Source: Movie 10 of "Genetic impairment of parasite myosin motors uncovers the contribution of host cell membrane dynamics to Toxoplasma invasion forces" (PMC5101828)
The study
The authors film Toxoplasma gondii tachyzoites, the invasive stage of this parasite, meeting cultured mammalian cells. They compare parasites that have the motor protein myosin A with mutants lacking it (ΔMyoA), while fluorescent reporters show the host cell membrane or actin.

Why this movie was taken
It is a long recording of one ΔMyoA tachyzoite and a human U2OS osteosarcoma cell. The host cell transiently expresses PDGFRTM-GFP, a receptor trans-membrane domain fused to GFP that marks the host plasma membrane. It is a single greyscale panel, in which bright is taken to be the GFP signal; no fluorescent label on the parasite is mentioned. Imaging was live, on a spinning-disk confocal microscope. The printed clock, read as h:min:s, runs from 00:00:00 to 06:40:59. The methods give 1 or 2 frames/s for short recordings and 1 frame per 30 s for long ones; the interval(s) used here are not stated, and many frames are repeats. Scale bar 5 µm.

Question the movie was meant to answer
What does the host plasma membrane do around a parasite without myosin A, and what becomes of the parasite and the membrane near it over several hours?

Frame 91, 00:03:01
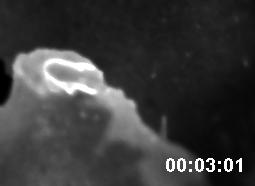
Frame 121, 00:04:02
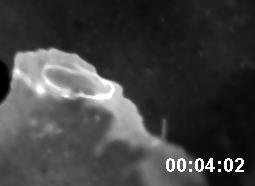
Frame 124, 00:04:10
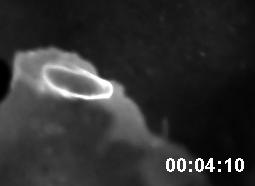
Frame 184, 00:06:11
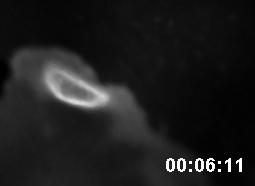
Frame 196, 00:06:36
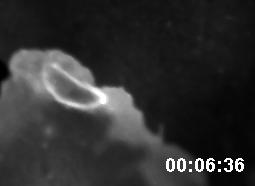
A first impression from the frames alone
The end that closes last in view is not the end that is released last. Seen: the U is open toward the free edge and a cap joins its arms by about 00:03:30. Later the capped end lies free in the cytoplasm, while the opposite end, which looked closed from the start, meets a strand at 00:09:11 and margin puncta until about 00:29:40, then tapers and rounds off. In simple cup closure, the last opening would be expected to become the scission site. Inference: there may be two separate events, a fast ruffle closure at one end and a slow scission or neck at the other. The first end may have stayed open, or linked to the surface, above or below the imaged plane. This would mean about 25 min of connection to the surface after apparent closure. Focus changes and the unrecorded gap before 00:09:07 weaken the identification of the ends.

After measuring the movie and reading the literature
Closing end of the wrap leaves surface first
In one recording of one parasite, the end of its membrane wrap that closed last was clear of the cell edge while the opposite end still touched that edge until about 29 minutes, but this was seen in a single, changing image plane beside surface folds that were already there, so it does not show where or when the vacuole was cut free.

A motor-impaired parasite is wrapped by host membrane ruffles. The reader noticed that the end of the wrap that closes last is not the end that last touches the surface, and suggested a fast closure at one end and a slow scission at the other. The deciding tests (z-stacks, a medium-access probe, scission and junction markers) cannot be run on this single-plane movie, and 0 of 2 informative other movies repeat the pattern. What follows concerns one event.

The order itself is largely there. A U of bright membrane opens to the right, and its arms meet at 03:26-03:30. From 09:07 the opposite, left end lies at the cell edge. A streak and puncta link it to a margin spur, it is V-shaped at 26:40-29:40, and it is separate and rounding by 30:40-32:40. The right end shows no link after about 12 min, though it lies beside bright margin at 09:07-10:38.

Were the ends swapped in the 103 s gap? Probably not. The apparent jump is mostly a change of field and plane: frame 223 matches frame 59, taken at 01:57, at r = 0.84. After correction the vacuole moved about 1.3 um and its axis changed by about 5 degrees. Outline overlap alone cannot exclude a flip.

The same registration weakens the interpretation. Bright margin folds already cross the later left-end position in frame 59, and the U was watched in a different plane from the left-end contact. Nothing reports access to the medium, so 25 min of continuity is not shown.

Some measurements favour a real attachment. The vacuole swings from -14 to +8 degrees within a minute as the left end separates, and the lamella is seen to spread during or after separation, not clearly before it.

In Movie 2 the closing end keeps the strand and a bright stump. In Movie 9 the remnant is again at the closing end, with a later patch opposite. Movies 1, 3 and 4 do not inform the question.

The paper prints stills of this event in Fig. 3d without comment on the ends, and its cartoon places the remnant behind the parasite. Separation of ruffling from later sealing is known for macropinosomes.

I judge local geometry in a thin lamella tip most likely (about 60%), some physical attachment at that end 25%, and a true membrane tether or neck 15%.

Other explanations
1. Physical attachment of the first-enclosed end, released at about 30 min (25%; a true membrane tether or neck 15%). For: streak, puncta, V-shape, then swing and rounding. Against: one plane, 60 s sampling, overlapping folds, 0 of 2 informative movies. A tether need not have an open lumen.
2. The closing end also stayed attached, out of plane, and was released unseen (10%; can coexist with the others). For: bright margin and fold beside it at 09:07-10:38; the long stump at the closing end in Movie 2. Against: no link seen after about 12 min.
3. End-for-end flip in the gap (under 5%). Against: 103 s, same axis, small corrected motion. Not excluded by outline overlap.
4. The bright right cap is the ruffle scar: undecided, since Movie 9 shows patches at both ends.

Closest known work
PMC5101828 (source; opened), the nearest. Same: ruffle closure and entry through the junction are separate processes. Differs: it puts the ruffle remnant at the rear and does not mention late contact at the opposite end.
PMC8355319 (opened; macropinosome light-sheet study). Same kind: ruffling is separated from later sealing and separation from the plasma membrane. Differs: macrophages, no parasite, no opposite-end release in the passages read.
PMC8339009 (search abstract only; Salmonella SopD). Same kind: plasma-membrane scission as a regulated step in ruffle-type entry. End geometry not checked.
A Toxoplasma study of twisting and membrane fission, known from memory, was not retrieved and is only a lead.
Left as new: only the description, in one event, that the first-enclosed end is the last seen at the margin.

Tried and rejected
Outline overlap as a flip test: does not discriminate (0.75 against 0.73). Arc-sampled intensity around the left tip as a neck measure: catches ring and host margin, no clear drop at separation. Lumen-to-exterior distance: segmentation leaked in several frames, the threshold drifts, and the rise precedes the visible separation. First registration with an 8 px search failed because the field shift was larger. Radial contour fails at the left end in frames 255-287, so end widths there were not used. Bright cap as a marker of the closing end: rejected, Movie 9 shows patches at both ends.

